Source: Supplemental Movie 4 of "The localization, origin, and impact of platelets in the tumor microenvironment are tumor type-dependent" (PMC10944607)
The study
The authors compare two mouse tumors, AT-3 mammary tumors and B16F1 melanoma, asking where platelets are found in them and what platelets do to tumor vessels and immune environment. Methods include intravital microscopy, tissue staining and platelet depletion.

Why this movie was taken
It is part of the basic intravital description of platelets in tumor vessels. A living wild-type mouse, not platelet-depleted, carries an AT-3 tumor grown from cells injected under the dorsal skin and viewed through a dorsal skinfold chamber. Fluorescent antibodies were injected intravenously: GPIX (red) marks platelets, Gr-1 (green) marks neutrophils, and PECAM-1 (white) marks vessel endothelium. The caption says the vessels filmed include angiogenic sprouts. Single panel, 98 frames; the printed clock runs from 0.00 to 4.90 s, about 0.05 s per frame. Scale bar 20 µm.

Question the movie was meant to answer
How do platelets behave inside the vessels and sprouts of this tumor, in terms of movement, position relative to the vessel wall, grouping, and relation to Gr-1-positive cells?

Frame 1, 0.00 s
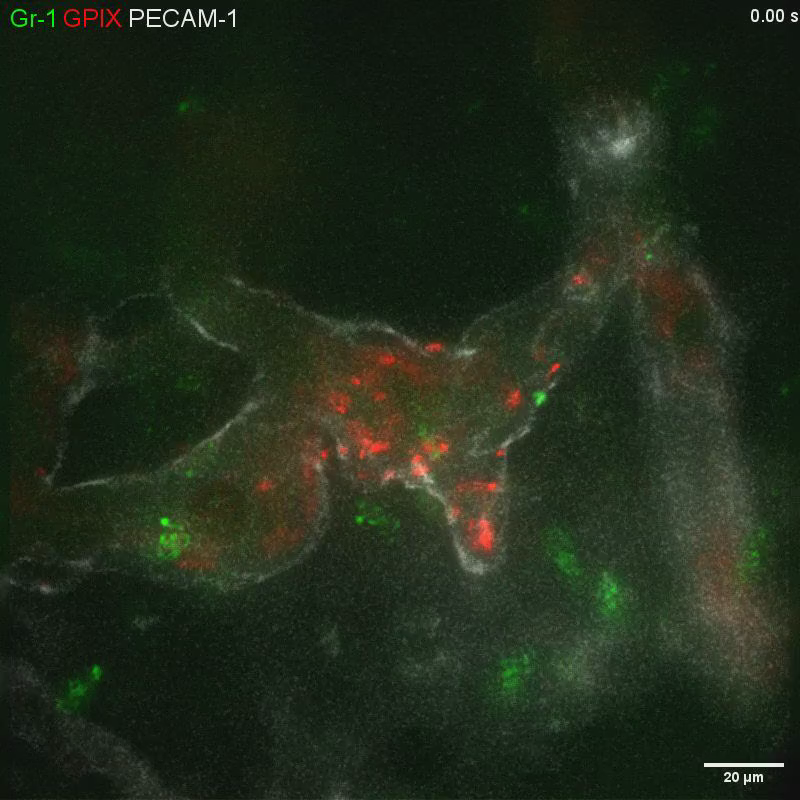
The system is a tumor microvessel feeding an AT-3 mammary tumor, where PECAM-1-positive endothelium encloses the blood and extends angiogenic sprouts. In a healthy vessel, flow carries single platelets past an endothelium that resists their adhesion. Tumor vessels are typically irregular and leaky, and a blind sprout has no outlet, so its blood should move slowly, giving platelets time to linger. The movie asks whether these platelets stream, stick or group, and whether they associate with Gr-1-positive cells, mainly neutrophils, though Gr-1 antibody can also bind some monocytes.

Here the endothelium outlines a wide, uneven junction with several branches and a tapering pouch, closed at its tip by PECAM-1 signal, probably a lumenized sprout. Platelets crowd the junction, many along its sprout-bearing wall, and a GPIX-bright mass several micrometers long fills much of the sprout near its tip. Mouse platelets are only 1–2 µm across, so this is probably a group. Compact GPIX spots lie among hazier signal that could be platelets in motion or out of focus; one frame cannot separate adhesion from slow flow. One Gr-1 patch adjoins platelets in the junction, while several Gr-1-positive cells appear outside the outlined lumens, perhaps extravasated or in vessels out of focus.

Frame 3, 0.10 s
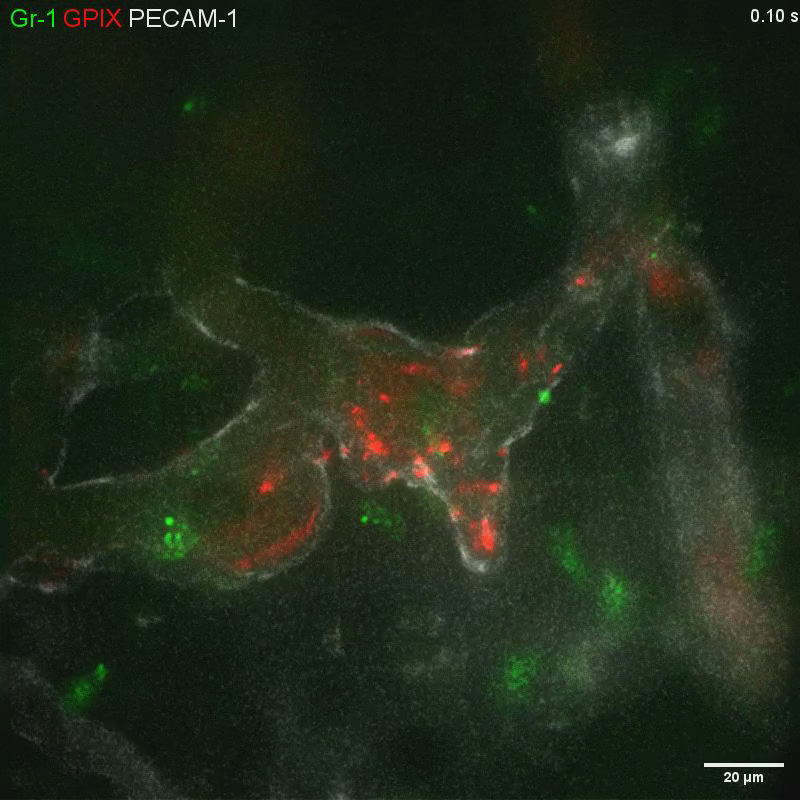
Two platelet populations are separating within the same blood space: some move with the flow while others hold position beside them. Along the junction wall opposite the sprout, GPIX spots shift steadily toward the branch next to the wall-lining Gr-1-positive cell, and one already at the branch mouth moves up it. If these are the same platelets in successive frames, they travel at roughly 50 to 110 µm/s. In the neighboring rounded limb, hazy GPIX signal becomes a curved streak following the endothelium away from the junction, probably one fast platelet or several in file blurred by motion.

The mass near the sprout tip and the clusters on the sprout-bearing wall barely change. This supports stagnant flow in the sprout, while platelets holding along the junction wall may be tethered to endothelium or to each other. A tenth of a second cannot prove firm adhesion. Platelets also remain beside the Gr-1 patch, but proximity alone does not establish binding.

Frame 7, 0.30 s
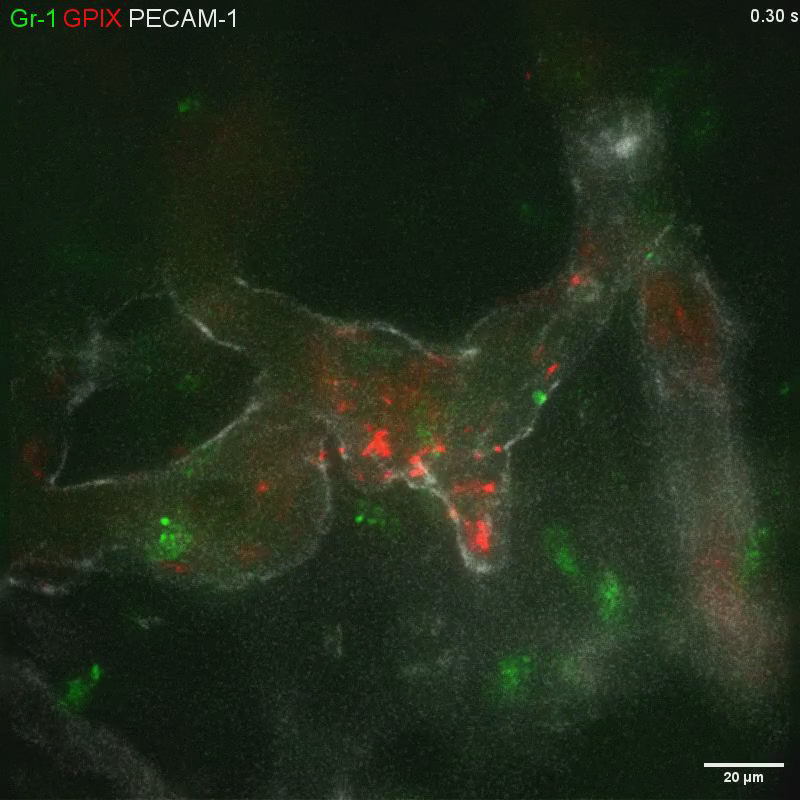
Blood still sweeps through the junction and rounded limb, while platelets on the sprout side stay in place. Along the opposite wall, one GPIX spot advances steadily at roughly 70 µm/s, and others move up the branch past the wall-lining Gr-1-positive cell. In the rounded limb, the streak sweeps along the curved endothelium toward the Gr-1-positive cell at the limb's far end, and by 0.30 s a small elongated GPIX spot, probably a platelet from that streak, lies between this cell and the endothelium.

Near the sprout-bearing wall, a short trail of platelets closes onto the existing group, leaving one compact, roughly triangular mass. They may have been captured by platelets already held there, although platelets overlapping at different depths could look similar. Once formed, the mass holds position, as do the sprout-tip group and a platelet on the branch wall about 7 µm beyond the wall-lining Gr-1-positive cell, too far to be touching it. Holding so close to moving neighbors favors tethering in the junction; in the sprout, stagnant blood remains sufficient. Some stationary mid-lumen spots may be attached to wall above or below focus.

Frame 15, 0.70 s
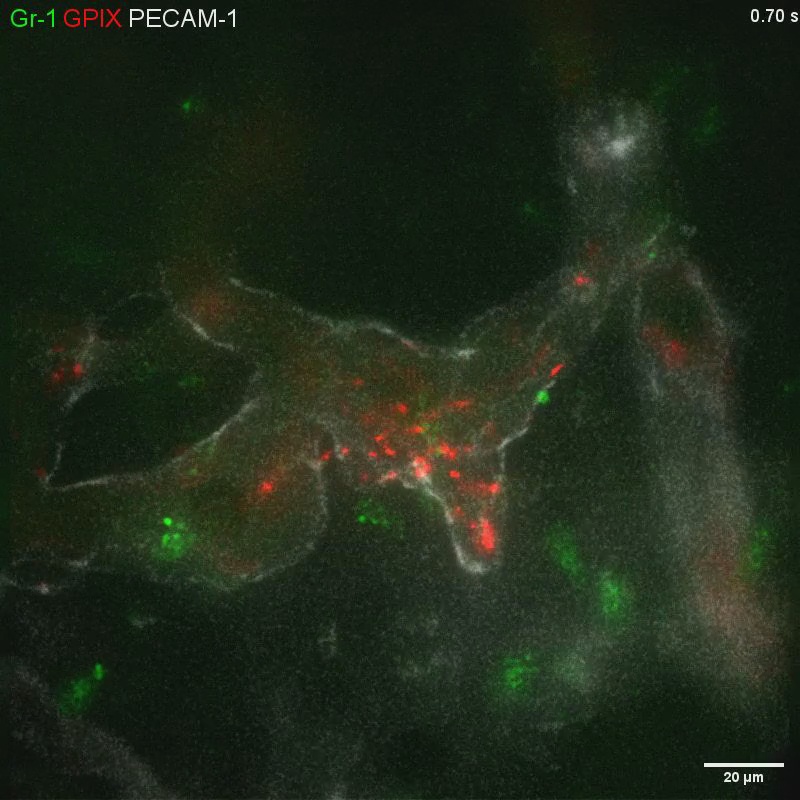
The compact mass proves to be a loose, short-lived grouping: by 0.45 s it is breaking into separate, slightly elongated platelets, and by 0.70 s these are scattered across the lower junction toward the sprout mouth and Gr-1 patch. My earlier reading that it held position in a way that favored tethering was too strong; slow platelets converging, overlapping in depth or briefly touching explain it better. Firm, activated aggregates would be unlikely to come apart so easily, although some members may simply have left the focal plane.

Brief stops occur too. Beside the Gr-1-positive cell of the rounded limb, the newly arrived platelet becomes compact and stays from 0.35 to 0.55 s, then is gone, while others still sweep around that limb at over 100 µm/s. A platelet that had sat on the sprout mouth's far wall creeps off at about 20 µm/s from 0.40 s. Along the opposite wall a platelet moves at about 65 µm/s.

The sprout-tip group, the cluster at the sprout's base and the platelet beyond the wall-lining Gr-1-positive cell all stay, making these better candidates for adhesion, or in the sprout, stagnation. Around the Gr-1 patch most platelets rearrange, but one compact platelet keeps its place at the end nearest the sprout's base.

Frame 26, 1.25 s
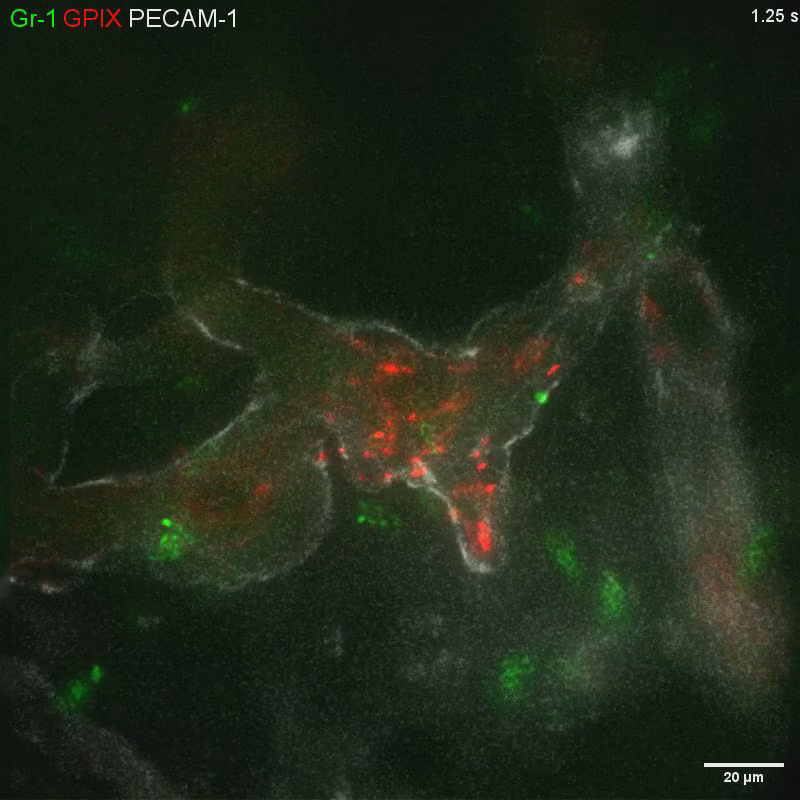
A new batch of platelets is carried into the junction, passing over a bed of platelets that stays almost fixed. From about 0.90 s, hazy GPIX signal fills the junction's center and opposite side, with brighter streaks near the wall by 1.25 s. The held platelets stay sharp throughout, so the haze is more likely moving or out-of-focus platelets than a focus shift. Vessel and held platelets also jerk together by about 1 µm every 0.33 s, roughly 180 times a minute. That matches breathing in ketamine/xylazine-anesthetized mice [PMC8222234], so it is probably respiration.

Many platelets scattered along the sprout-bearing wall at 0.70 s keep their arrangement for the next half second, as do the sprout-tip group and the platelet beyond the wall-lining Gr-1-positive cell. A lone mid-limb platelet also holds while hazy signal changes around it, so it is probably attached to wall above or below. Platelets from the sprout's base cross the sprout mouth at roughly 15 to 30 µm/s and slow to about 10 µm/s near its far wall, consistent with slow flow there.

The junction's Gr-1 patch also stays put, suggesting a wall-held cell. A GPIX cluster beside it at 0.80 s moves off toward the branch by 0.90 s, so that contact, if real, was brief; the compact platelet at the patch's end stays.

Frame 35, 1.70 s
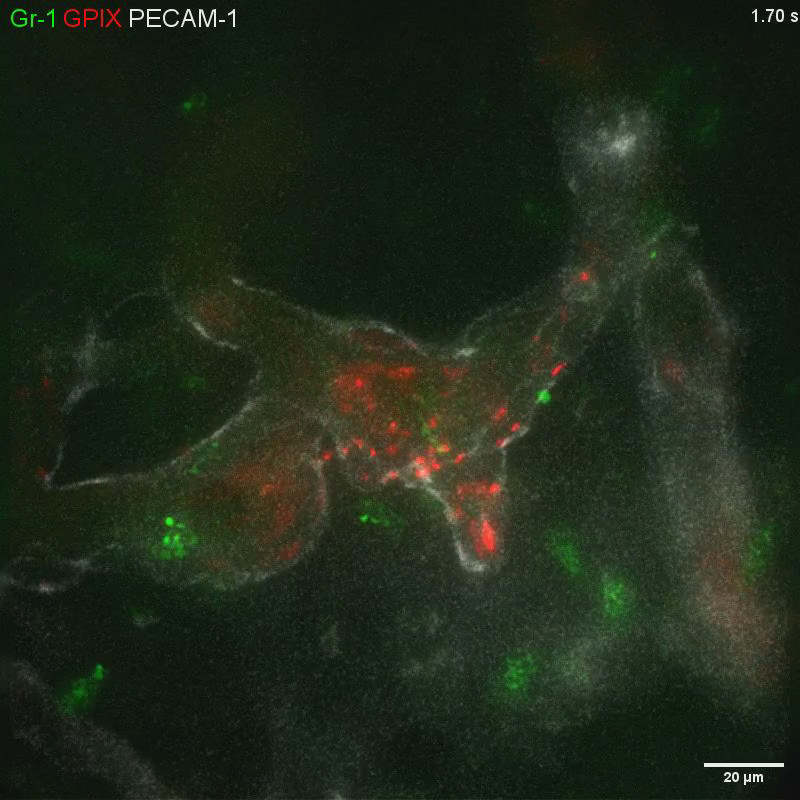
Blood keeps delivering platelets in uneven batches, and some loiterers at the sprout mouth leave without the sprout's contents being flushed. The haze that filled the junction thins by about 1.50 to 1.55 s, then fresh GPIX signal enters on the side nearer the rounded limb, where another streak follows the curved endothelium at 1.60 s.

The small file of platelets at the sprout mouth drifts along the far wall toward the wall-lining Gr-1-positive cell, covering roughly 10 µm in 0.45 s and speeding up as it nears the branch. That pace, well below the mainstream speed, fits slow near-wall flow or transient tethering, so these platelets are not firmly adherent. Deeper in, the short GPIX band and the tip group stay put, suggesting that flow exchanges blood at the mouth but scarcely reaches the blind end.

The base cluster and the platelet beyond the wall-lining Gr-1-positive cell also persist. So does the compact platelet at one end of the junction's Gr-1 patch, which has now kept its place for 1.7 s while several batches passed. That makes it a good candidate for contact, though both cells may simply be held on the same wall.

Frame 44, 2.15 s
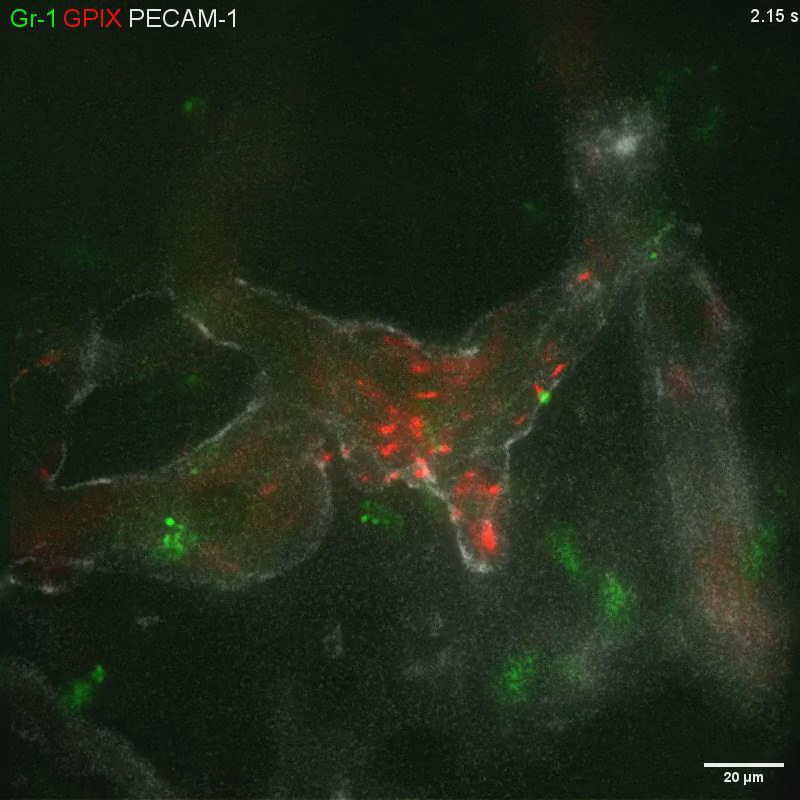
Flow in the junction is layered: platelets move fast in the stream and slowly near the sprout-bearing wall. One passes along the opposite wall at roughly 50 to 95 µm/s. From about 1.95 s a fresh batch crosses the junction, with an elongated platelet in mid-lumen moving at about 75 µm/s. Nearer the sprout-bearing wall, new arrivals move more slowly, and a row along that wall is fixed. This gradient is expected of shear, but the fixed row probably needs adhesion too. The batch looks clumped beside the Gr-1 patch, but given how the earlier mass dispersed, this may be only crowding.

From the sprout mouth, a leading platelet, or two in close file, moves along the far wall at about 30 µm/s and by 2.00 s reaches the wall-lining Gr-1-positive cell. There it slows to about 6 µm/s and lies against the cell through 2.15 s, so this could be a transient interaction or a pause in the slow flow around the cell. Another platelet follows the same path. At the Gr-1 patch, the platelet at its end persists. A platelet from the sprout's base drifts into the mouth and slows to about 10 µm/s just outside the short GPIX band, while the tip group stays put.

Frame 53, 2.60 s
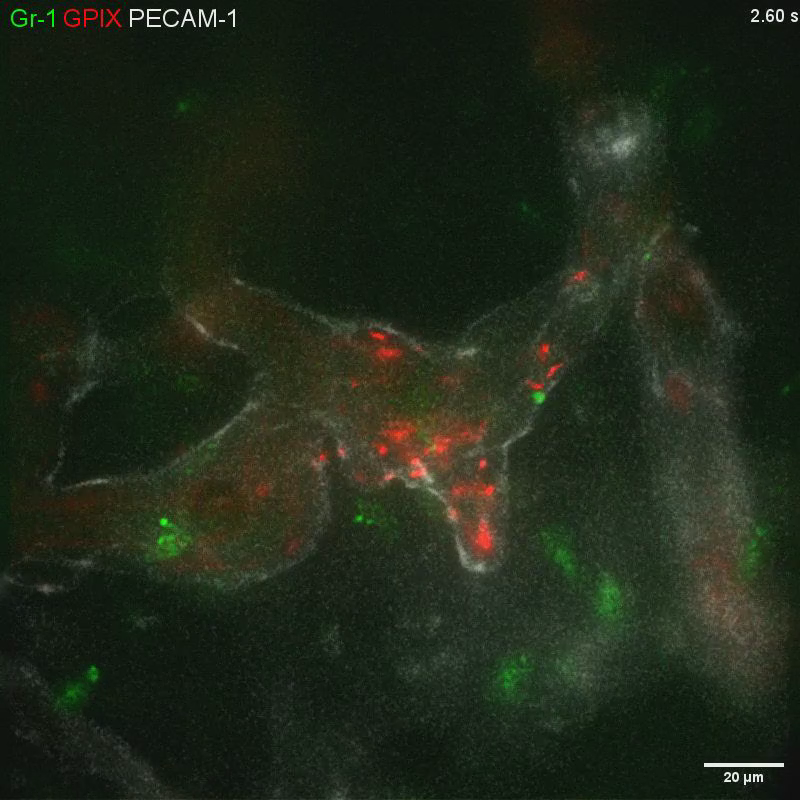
The wall-lining Gr-1-positive cell sits on the slow lane along the sprout's far wall, and platelets stop there and leave one at a time. GPIX signal lies against the cell throughout this interval. At about 2.30 s it stretches toward the branch, and one platelet then leaves up the branch at about 25 µm/s, just as the follower arrives and stops beside the cell. At least one platelet is therefore always within 2 to 3 µm of the cell, though first arrival and follower cannot be told apart. Stopping and release favor weak, brief tethering over stable binding, but slow flow around a cell bulging from the wall could also delay them.

At the sprout mouth, the platelet that drifted in from the sprout's base skims past the short GPIX band toward the far wall at about 10 µm/s. The band loses no visible member, so the mouth exchanges platelets with the junction while the sprout's interior does not. The tip group still does not move.

In the junction, slow platelets accumulate around the Gr-1 patch, and their crowd stretches toward the branch by 2.60 s. It keeps changing shape, so it is more likely layered traffic over wall-held platelets than an aggregate. Meanwhile, platelets run along the opposite wall at about 80 µm/s, and streaks sweep through the rounded limb, so the crowd is not blocking flow.

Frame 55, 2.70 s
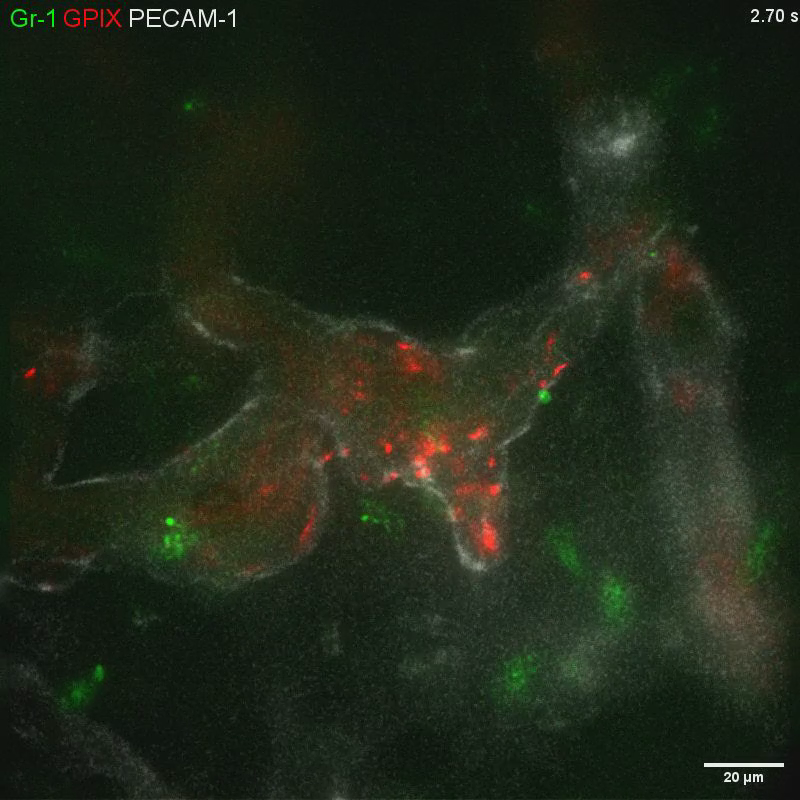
The crowd around the junction's Gr-1 patch thins within 0.1 s, confirming layered traffic rather than an aggregate. Its hazy part clears by 2.65 s, exposing compact platelets that were there beneath it. The pair on the sprout-bearing wall and a lone neighbor keep their spacing, so these remain the best adhesion candidates. Some GPIX signal still adjoins the patch, and an elongated platelet on the branch side lags, barely advancing once it is distinct. Meanwhile, two platelets along the opposite wall travel together at roughly 60 to 75 µm/s, and a new streak curves along the rounded limb's endothelium.

At the wall-lining Gr-1-positive cell, the elongated GPIX signal opens into a V at 2.65 s and is a compact spot by 2.70 s. Either two platelets lay against each other there and one has let go, or a single discoid platelet tumbled while loosely held. Just beyond, one platelet holds against the wall while another creeps up the branch at about 20 µm/s, so even this slow lane mixes pausing and moving platelets. The sprout's band and tip group move only with the whole tissue, which shifts by about 1 µm.

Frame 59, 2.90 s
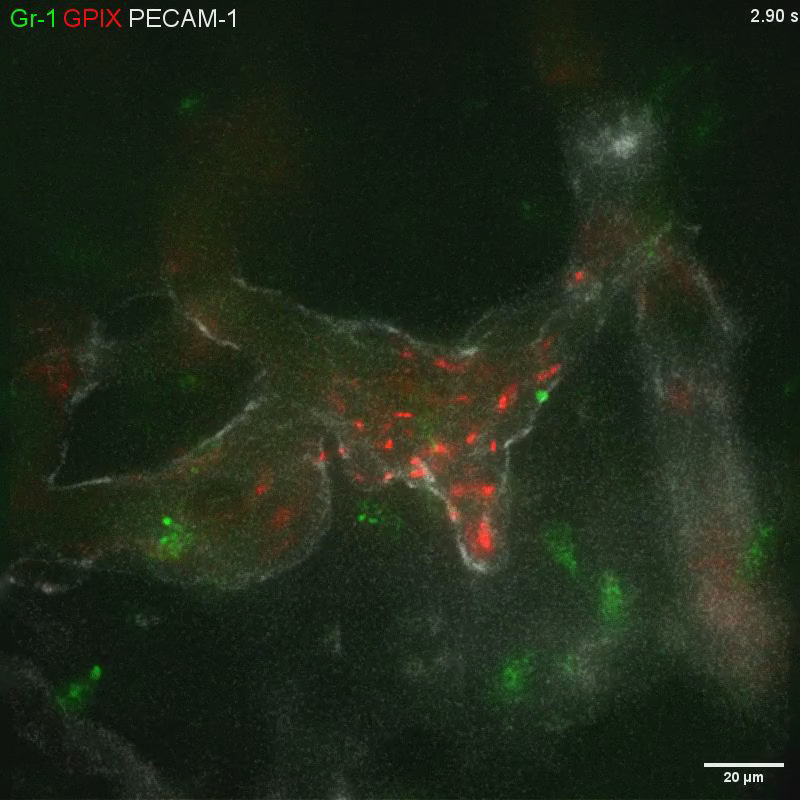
The elongated platelet on the branch side of the Gr-1 patch was not held. My last note called it lagging, but it now glides some 11 µm toward the branch in 0.2 s, roughly 50 µm/s. A smaller platelet separates from the crowd by the patch and follows it, while other GPIX signal stays beside the patch, so only some of those platelets may be tethered there.

Mid-lumen and opposite-wall platelets also move at about 40 to 60 µm/s, passing a lone platelet that keeps its place and is probably wall-attached. In the rounded limb, streaking platelets sweep past the Gr-1-positive cell at roughly 120 µm/s or more, with no visible capture.

At the sprout mouth, a platelet creeps along the far wall at about 20 µm/s, feeding the slow lane. Ahead, a compact platelet stays against the wall-lining Gr-1-positive cell until about 2.80 s and then edges off it by 2.90 s, heading toward the platelet held on the wall just beyond. GPIX signal had adjoined that cell for at least 0.7 s, so the contact is longer than simple passage but still reversible. The deeper band and tip group remain in place.

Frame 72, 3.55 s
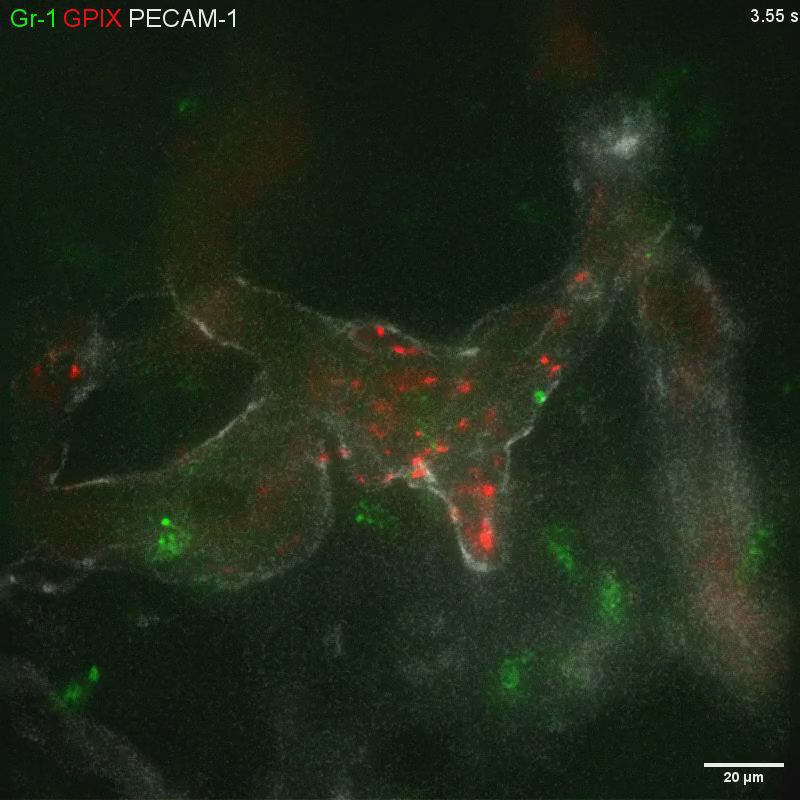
Platelets come in pulses, and this interval separates those held at the walls from those only loitering. The junction's center partly empties by 3.10 to 3.20 s. A fresh batch then enters along the opposite wall, and by 3.55 s discrete platelets are spread across the lumen. Several compact mid-lumen platelets near the sprout-bearing wall drift toward the branch or disappear, so compactness alone was a poor sign of attachment. The row on that wall and the cluster at the sprout's base keep their positions throughout, favoring adhesion there.

At the junction's Gr-1 patch, bright GPIX signal gathers around 3.35 s and disperses within 0.1 s, but the compact platelet at its end persists, consistent with contact or a shared wall attachment. The platelet that slid off the wall-lining Gr-1-positive cell reaches the one long held on the wall 7 µm beyond and abuts it in a V at 3.00 s. From about 3.15 s it sits beside it as a separate compact spot through 3.55 s, so pausing does not require Gr-1 contact. Another platelet, from the sprout mouth, passes the Gr-1-positive cell at 3.20 to 3.30 s at about 45 µm/s without stopping, while a leader creeps up the branch at about 10 µm/s. The sprout-tip group remains.

